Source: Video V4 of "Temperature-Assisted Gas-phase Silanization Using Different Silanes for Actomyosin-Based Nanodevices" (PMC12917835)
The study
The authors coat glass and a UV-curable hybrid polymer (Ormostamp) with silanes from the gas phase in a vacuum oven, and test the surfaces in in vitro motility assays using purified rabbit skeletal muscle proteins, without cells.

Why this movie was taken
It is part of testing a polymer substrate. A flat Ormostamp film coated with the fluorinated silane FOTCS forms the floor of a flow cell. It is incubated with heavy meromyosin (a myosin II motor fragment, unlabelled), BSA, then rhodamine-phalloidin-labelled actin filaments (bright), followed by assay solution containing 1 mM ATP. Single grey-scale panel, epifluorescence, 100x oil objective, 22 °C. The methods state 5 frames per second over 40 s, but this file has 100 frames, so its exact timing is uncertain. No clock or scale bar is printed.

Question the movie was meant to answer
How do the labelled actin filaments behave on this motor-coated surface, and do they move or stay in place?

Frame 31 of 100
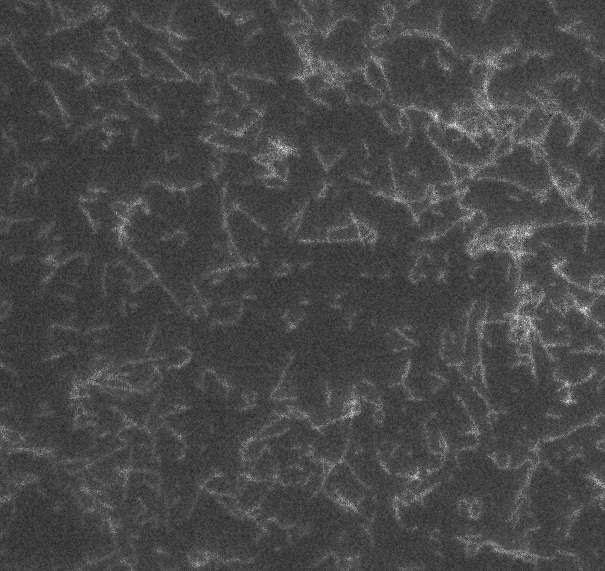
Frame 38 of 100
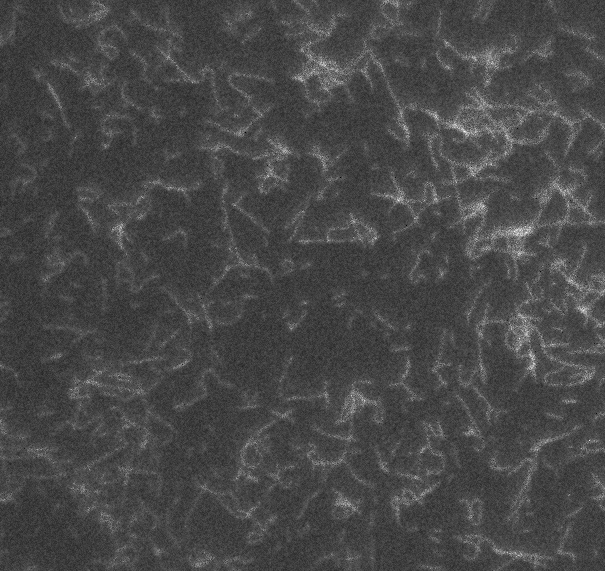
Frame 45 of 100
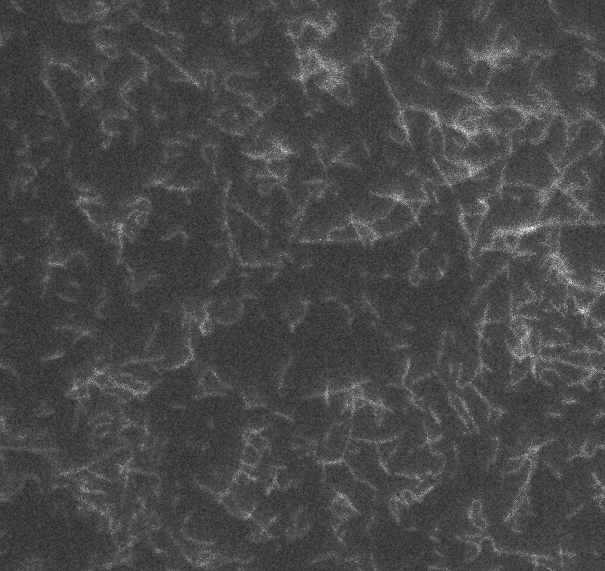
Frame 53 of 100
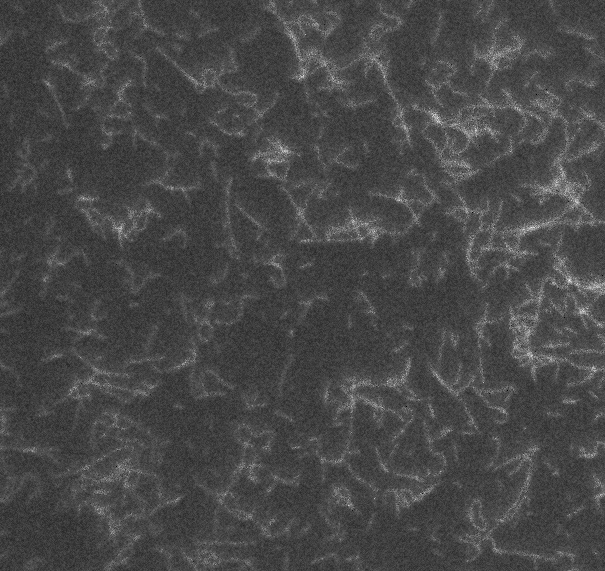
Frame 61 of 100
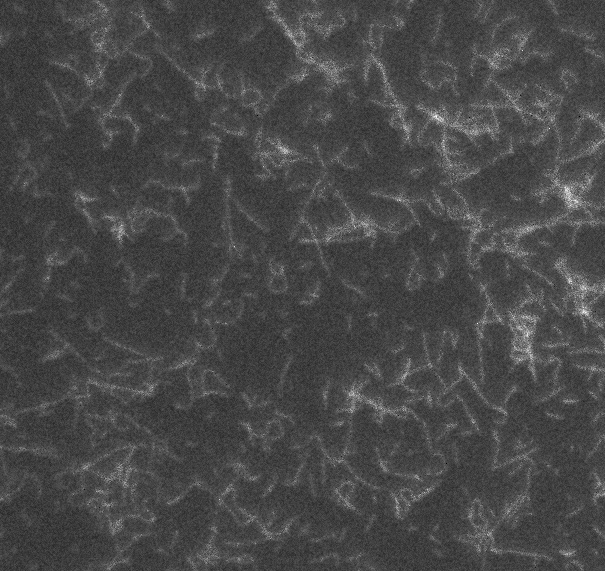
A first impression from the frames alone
A mobile filament appears to arrive, stop at a fixed point and stay straight for about half the movie without buckling. Seen: loose strands occupy this place around frames 20-29. A strand extends into it by frames 34-38 and ends beside the mesh. A strand on almost the same line, with almost the same lower end, is present in the later sampled frames until blur sets in. The notes record the arrival but not the long hold. Known: a filament whose front alone is blocked while motors push behind should buckle, curl or rotate. Inference: this straight arrest differs from the crumpling seen elsewhere. It would fit tethering at many points along the filament, or a pinned rear with motors pulling it taut. It would be a direct mobile-to-pinned transition during recording, so not all pinning would date from landing. An alternative is a stream of different filaments reusing one track.

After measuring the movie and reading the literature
One long-held strand is several filaments sharing a line
A straight line that seemed to be one moving actin filament stopping for good is a join of several filaments: its upper part carried actin from the first frame, its lower part is loops that folded onto it, and another filament later slid along it and left.

First, the limits. Filaments here are crowded and one colour, so no filament can be followed by name through a crossing. The account rests on one strand. A test meant to show that the dim remaining filament is fixed came out uninformative, and a search for the same brightness rise on other held segments found 1 of 19, though it also missed the case in hand.

Actin filaments driven by surface-bound myosin often stop where a motor head fails to let go. The first reader saw a straight strand appear around frames 29-38 and read it as one moving filament arrested in view. The strand is real: 90-95% filled in nearly all samples from about frame 36 to 80 and brighter than all 3000 random placements of its path. Drift, focus and repeated frames do not explain it.

It is not one arrival. The upper third carries actin from frame 1, its tip still in frames 13-35, and Fig 7a, the same field, shows actin there. The lower third is a loop and a hook already nearby that fold onto the line in frames 28-38, leaving a small loop. The last gap closes at 34-38. The arrival is a join.

Later the upper line brightens from about 10-12 to 30 units as a front runs down it from about frame 48, and dims again behind a trailing edge at 67-74. Isolated straight segments have a median of 12.9, and none of 48 reaches 25. So one filament's worth of light remains before and after, with more than one during the pass. From frame 82 the line opens into loops. Both of the reader's refuting conditions are at least partly met.

Part of the idea survives: loops free at frame 25 are fixed by 38, so capture can follow landing. A glass movie shows this more cleanly. One filament slides in at frames 15-20, then buckles and writhes in place to the end; another slides in, stays mostly straight, bends at its rear and creeps on. The first is the textbook behaviour of a filament caught at its front. Pauses caused by strongly binding motors are published, dead heads lower the motile fraction, and the paper reports about 70% motile filaments on this polymer.

What holds the residual, whether it is one filament throughout, and whether held filaments steer others are untested. I rate this as ordinary pinning plus one shared path.

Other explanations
(a) One mobile filament arrives at frames 29-38, stops and stays straight (about 5%). For: the line becomes continuous just then and stays. Against: early occupancy, lower part made of other loops, brightness above all 48 single segments in frames 53-66, break-up from 82.
(b) Only a stream, nothing held long (about 10%). For: one pass seen; texture cannot show that the residual is fixed. Against: the upper tip stays within 5 px for 22 frames (13-35), and the level returns to that of one filament after the pass.
(c) Pinned rear pulled taut in the lower part (about 25% as a sub-mechanism of the composite). For: curved loops straighten in 31-38. Against: no polarity; two loops folding together looks the same.
(d) Drift, focus, bleaching, repeated frames (under 2%).

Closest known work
Nearest: PMC5524339 (opened, passages): traces a filament sliding on HMM that pauses and resumes when 0.01% strongly binding G680V myosin is added. Same: mobile-to-held change in mid-recording. Differs: added mutant motor, sparse filaments.
PMC6494787 (opened): motile fraction 47-82% rises to about 90% on TMCS when dead heads are removed. Same: filaments held on unpurified HMM. Differs: fractions, no single captures in the parts read.
PMC12056559 (opened, passages): simulations of end-pinned filaments that rotate, beat or fluctuate; cites such experiments.
PMC11445438 (opened, passages): 0.7-1 motile without dead-head removal.
Left as new: nothing established; a pass along one occupied line (1 event) was not found in print in 7 searches.

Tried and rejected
Following the strand as one filament: its upper tip is still while the lower part is assembled sideways. Texture as proof of a fixed residual: withdrawn after removing the background. Newly held pixels: 16 objects in the main movie, this strand's lower part largest (120 px); the next three lie in crowded mesh and cannot be read as single captures. First trailing edge (frames 10-14): timing too irregular for a direction. Speeds in um/s: not claimed, frame timing uncertain. Filaments tracked in other1: the one at (163,450) later bends and creeps, so it is not a clean straight hold.

